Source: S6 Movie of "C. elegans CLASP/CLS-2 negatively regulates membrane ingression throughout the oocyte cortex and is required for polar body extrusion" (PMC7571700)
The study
The authors film live C. elegans oocytes in meiosis I and compare controls with oocytes lacking CLS-2 (a CLASP protein that stabilises microtubules), KLP-18 (kinesin-12) or MEI-1 (katanin), to ask how the meiotic spindle relates to polar body extrusion, the step that discards chromosomes into a small cell.

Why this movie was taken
It is one of two example movies of cls-2(or1948) mutant oocytes (a probable null allele) in the membrane series, alongside control, klp-18(RNAi) and mei-1(RNAi) movies. Single panel, one oocyte filmed ex utero (mother cut open) by spinning disk confocal. mCherry::PH marks the plasma membrane (black, inverted) and GFP::H2B marks chromosomes (magenta). Five focal planes covering most of the meiotic chromosomes are projected (membrane summed, histone maximum). Images were taken every 10 s, 1 µm between planes; 28 frames, no printed clock or scale bar.

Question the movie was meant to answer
In an oocyte lacking CLS-2, how does the plasma membrane behave near the chromosomes and elsewhere around the oocyte, and where do the chromosomes end up?

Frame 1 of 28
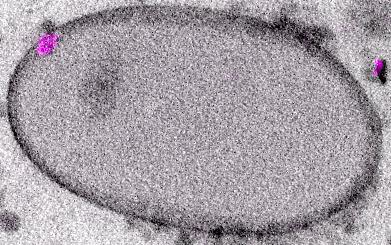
This is a C. elegans oocyte in meiosis I, a large cell that must discard half of its homologous chromosomes into a tiny polar body while keeping nearly all its cytoplasm. Normally a spindle built without centrosomes sits at the cortex and turns end-on to it as anaphase nears. Actomyosin contraction then makes shallow furrows across much of the oocyte, while a contractile ring forms over the spindle, draws membrane inward around the outer chromosome set and pinches it off. CLS-2 stabilises microtubules and is needed for normal spindle assembly and chromosome separation. The mutant therefore tests whether the ring can work without a proper spindle, and whether CLS-2 also influences the cortex elsewhere.

At this point the oocyte has not visibly begun extrusion. H2B marks one compact chromosome mass against the membrane near one end, with no separated sets, so the chromosomes have reached the cortex and are probably before or at the start of anaphase; spindle microtubules are unlabelled. The PH-marked membrane is a largely smooth oval with no clear furrow, including beside the chromosomes. A diffuse PH haze deeper in the cytoplasm is of uncertain origin, perhaps internal membrane or membrane out of focus. The histone spot outside the oocyte is not part of its meiotic chromosome mass.

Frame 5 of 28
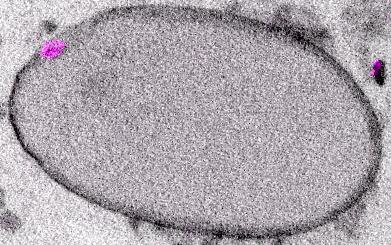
The oocyte's cortex has begun to deform around the chromosomes, probably as actomyosin contractility rises near anaphase onset. Over about 40 s, the rounded membrane beside the chromosome mass flattens into a shallow depression with a shoulder on either side. The change is progressive from the second frame onward. The depression opens a gap from a PH-positive body just outside that stays in place, while the far end of the oocyte hardly moves, so this is local inward movement rather than drift of the whole cell.

The chromosomes move slightly inward with the cortex and their long axis tilts, but H2B still marks one compact mass with no separated sets. The PH signal is weak over them, perhaps because sloping membrane is spread across the summed planes; a ring cannot be resolved. This could be early furrowing around the chromosomes or broader cortical contraction.

The deeper PH haze has largely faded, so it was a transient membrane feature or membrane that left the imaged planes.

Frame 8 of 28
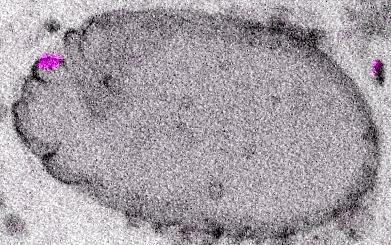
The oocyte's cortex has shifted from local flattening to active furrowing at several sites, probably because actomyosin is pulling membrane inward as anaphase begins. A shallow dent on the flank away from the chromosomes becomes a distinct notch within 20 s, then a short infolding. In the last 10 s, PH-marked folds also deepen on both sides of the chromosomes, and the membrane along the long sides and far end loses its smooth contour, although a small focus shift in that step may exaggerate the suddenness. Contraction is therefore not confined to the chromosome site, although the largest folds are in that half of the oocyte.

H2B still marks one compact mass, without resolved separation. One fold curls inward beside it, and a larger one lies across a small bulge on its other side; these could be edges of a polar body ring or ordinary cortical furrows. Furrowing at several sites is not itself abnormal, since control oocytes do it too. In cls-2 null oocytes the furrows are known to be deeper although cortical actomyosin looks normal, probably because altered microtubules under the membrane leave a softer cortex (PMC10569601).

The deeper PH signal has returned with a compact focus, and the return coincides with the focus shift, so it is more likely membrane entering the imaged planes than new membrane.

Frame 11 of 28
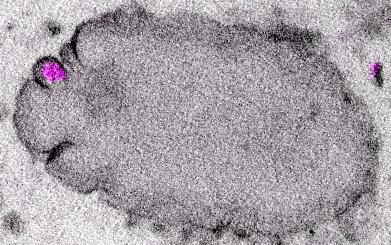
The oocyte is wrapping membrane around its entire visible chromosome mass, which looks like an early attempt at polar body extrusion. Over 30 s the fold that curled inward beside the chromosomes sharpens into a PH-marked furrow passing partly beneath them, while membrane arches over their outer face. This favours my earlier suggestion that the fold is one edge of a polar body furrow. The cytoplasm-facing side has no clear membrane, so the pocket is probably still open.

H2B keeps its elongated outline but turns by about 25° and shifts slightly inward, continuing the tilt seen from the start; its long axis, first parallel to the membrane, now points increasingly into the cell. The deforming pocket may be carrying the mass round, and without labelled microtubules this cannot be read as spindle rotation. There are still no separated sets. If the pocket closed now, it could take all the chromosomes rather than half.

Elsewhere, the flank notch deepens into a long infolding, and the small bulge beside the chromosomes becomes squeezed against the neighbouring lobe. The far end also flattens and indents, but less deeply. Small PH-marked rings and dots appear across the oocyte for about 20 s and then become sparse; they are perhaps narrow infoldings of the upper or lower surface seen end-on, or membrane vesicles. Actomyosin contraction probably drives both the pocket and the ectopic furrows, though neither actin nor myosin is labelled.

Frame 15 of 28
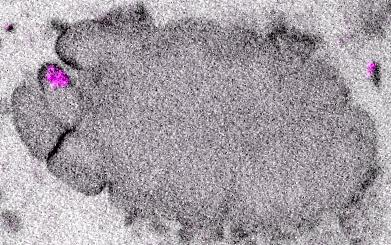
The oocyte does not close the pocket beneath its chromosomes; the furrows there reorganise and seem to reach deeper instead. The sharp PH-marked fold that passed partly under the chromosomes weakens within 10 to 20 s, so my earlier reading of it as an edge about to cut beneath them now looks premature. The small neighbouring bulge disappears, leaving an open cleft whose membrane curls inward as the adjoining lobe swells outward, probably because contraction pushes cytoplasm into it.

By the end, faint PH boundaries extend inward from the chromosome pocket around a paler patch of cytoplasm, one approaching the tip of the flank infolding. Perhaps a wide, deep polar body furrow is forming, or ectopic furrows are converging; the projected planes cannot decide between these.

H2B remains one mass under a membrane cap and moves slightly further inward, still without resolved separation. The flank infolding persists and straightens, and the far end remains indented, so contractility has not yet subsided.

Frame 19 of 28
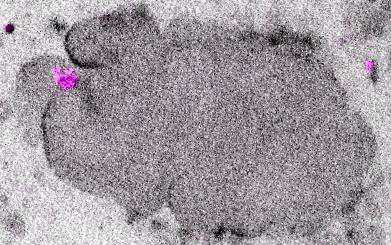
The oocyte briefly appears to enclose all its chromosomes in a deep membrane pocket, then loses that enclosure. Within 10 s, the flank infolding joins a PH-marked, U-shaped membrane beneath the chromosomes and the paler cytoplasm, which supports my earlier suggestion that these furrows were converging. The joined membrane lasts about 20 s, while its wall facing the outer lobe fades. In the last 10 s the U disappears as the flank infolding opens into a broad membrane curve. This rapid loss suggests furrow regression before scission, perhaps because the ring lacked organisation or stability without a normal spindle. Alternatively, the furrow and the now-faint lobe may have moved out of the imaged planes: the PH outline dims around the whole oocyte and the cytoplasm darkens steadily, so focus is drifting.

H2B loosens from one compact mass into a cluster with small outward projections. Individual chromosomes may be spreading, but two separated sets are not resolved and all remain near the cortex.

The far end keeps a clear step, and a cleft on the long side extends inward, so cortical contraction is still acting away from the chromosomes as the pocket there is lost.

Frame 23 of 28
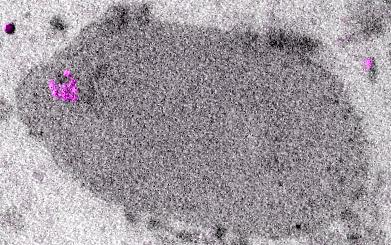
The oocyte's cortex relaxes and its furrows regress, so this attempt at polar body extrusion appears to fail and all the visible chromosomes stay in the cytoplasm. The membrane curve on the flank fades first, and within 20 s the outer lobe is continuous with the main cytoplasm. The notch in the oocyte's outline also fills in, which favours regression before scission. Focus is still drifting, with the cytoplasm darkening and the PH edge blurring, so loss of internal membrane alone would not settle it. The long-side cleft flattens over the same time, while the curled PH fold beside the chromosomes shortens and is gone 10 s later. Contraction now appears to be subsiding across most of the oocyte, though a shallow unevenness remains at the far end, probably as actomyosin activity falls with exit from meiosis I.

The chromosomes move only slightly; the membrane largely smooths out around them. H2B opens into a U-shaped cluster with one small knob, so chromosomes are loosening from each other without forming two sets. A faint PH haze on their inner side may be remnant furrow membrane.

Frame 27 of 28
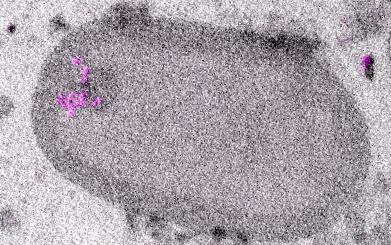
The oocyte rounds up after the failed extrusion, and its chromosomes disperse within the cytoplasm instead of leaving in a polar body. Over 40 s, the narrow end near the chromosomes becomes a broad, smooth dome: its tip draws back while the flank beside it fills out, as expected when local constriction is released and cortical tension evens out. No new furrow forms. In the last 10 s the imaged planes shift back abruptly, so the cytoplasm looks paler as it did during furrowing, yet no furrow or pocket reappears. This strengthens the case that the furrows truly regressed rather than drifted out of focus.

H2B breaks up progressively: the knob on the U-shaped cluster extends, detaches within 20 s, and further small clumps then separate in several directions. This scatter is not two-set segregation. Homologs or chromosome groups are probably separating without an organised spindle to hold them together, perhaps on the way to meiosis II, though no microtubules are labelled.

A compact PH focus among the chromosomes darkens, then fades, the final loss coming with the focus shift, while the haze on their inner side persists and broadens. Either could be furrow remnant or internal membrane around the chromosomes.

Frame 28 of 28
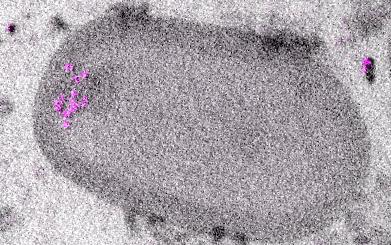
The oocyte ends the movie with no polar body visible and its chromosomes still loosening inside the cytoplasm. In this last 10 s, the H2B-marked bar beside the main cluster resolves into two spots, and the cluster itself opens into several small clumps. The clump that had strayed toward the cell interior now lies closer to the others, so the chromosomes are shifting in different directions rather than moving apart as two sets.

Roughly nine or ten clumps can be distinguished. C. elegans oocytes enter meiosis I with six paired homologs, so at least some homologs have probably come apart despite the failed segregation, although overlap in the projection makes the count uncertain.

The PH-marked cortex stays smooth and unfurrowed, which supports the end of this contractile episode, and the diffuse inner haze remains. The deep furrows here were not sufficient for extrusion. Deep furrows alone probably do not explain the failure either: about two thirds of cls-2 null oocytes fail, whereas KNL-1-depleted oocytes with similarly excessive furrowing usually extrude some chromosomes (PMC10569601). The lack of two separated chromosome sets, which both control oocytes have, is therefore a likely contributor.

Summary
A C. elegans oocyte normally discards half its homologs by coupling a cortical spindle to an actomyosin ring, while shallow furrows form and regress elsewhere. Without CLS-2, this oocyte began with one compact chromosome mass at a smooth cortex (0 s). Its membrane flattened beside the chromosomes by 40 s, and furrows formed at several sites by 70 s. From 90 to 140 s, membrane arched over the outer face of the chromosome mass as the flank furrow lengthened and the cortex elsewhere buckled. The elongated mass meanwhile turned about 80° in the image, from parallel to the membrane to pointing inward. From 150 to 170 s, the flank furrow and the membrane beneath the chromosomes joined; by 180 s that enclosure was gone. By 220 s the outer lobe was again continuous with the cytoplasm and most furrows had regressed. The chromosomes loosened from about 170–180 s and scattered into nine or ten clumps by 270 s, as the oocyte rounded up. Falling actomyosin activity probably explains the relaxation; neither it nor the microtubules were labelled.

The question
This movie answers partly. Near the chromosomes, the membrane ingresses, caps them and briefly seems to enclose them all, but never visibly pinches off (frames 8–18). Elsewhere, furrows form on the flank, long sides and far end, then regress (frames 8–23). Focus drifted during regression, but a return of the planes near the end showed no furrow, so the loss is probably real. The chromosomes' fate is clearer: all the visible mass stays inside, with no two-set segregation and no polar body (frames 23–28). A small H2B- and PH-positive spot outside stays in one place and changes with focus, so it is probably debris. In both control movies two chromosome sets are already apart and membrane ingresses around the outer one. One control also makes a flank furrow about as long as the flank infolding here, roughly 15% of oocyte length, so these movies alone do not prove excess. Published measurements do find abnormally deep furrows in cls-2 nulls, with apparently normal cortical actomyosin (PMC10569601). Ring structure and complete enclosure are unresolved in the summed planes.

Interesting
1. The deepest furrows form in the chromosome half. Chromosomes or spindle remnants may locally promote contractility, or that end may simply be softer. The bias is clear in this oocyte but probably not general, because the other cls-2 oocyte makes deep furrows all round, including the far end. Test: map furrow depth against chromosome distance in many oocytes, with labelled myosin and RhoA activity.

2. A flank furrow seems to join the chromosome pocket before both regress. Ectopic furrows might compete with the ring for contractile material, or divert it. Confidence is low, because the projection could superimpose separate membranes, and because loss of KNL-1 gives similarly excessive furrows yet usually allows extrusion (PMC10569601). Test: image full-depth stacks with labelled anillin and myosin, and partly reduce cortical contractility to see whether extrusion recovers.

3. The chromosomes loosen as the furrows regress, without forming two sets. The set retained in one control also spreads as its furrow relaxes, as do the chromosomes of the other cls-2 oocyte. Loosening and cortical relaxation therefore probably follow the same cell-cycle clock, even when segregation fails; release by regressing membrane is less needed as an explanation. The timing overlap is clear, the link moderate. Test: label cohesin and tubulin with H2B, then block separase or furrowing separately.

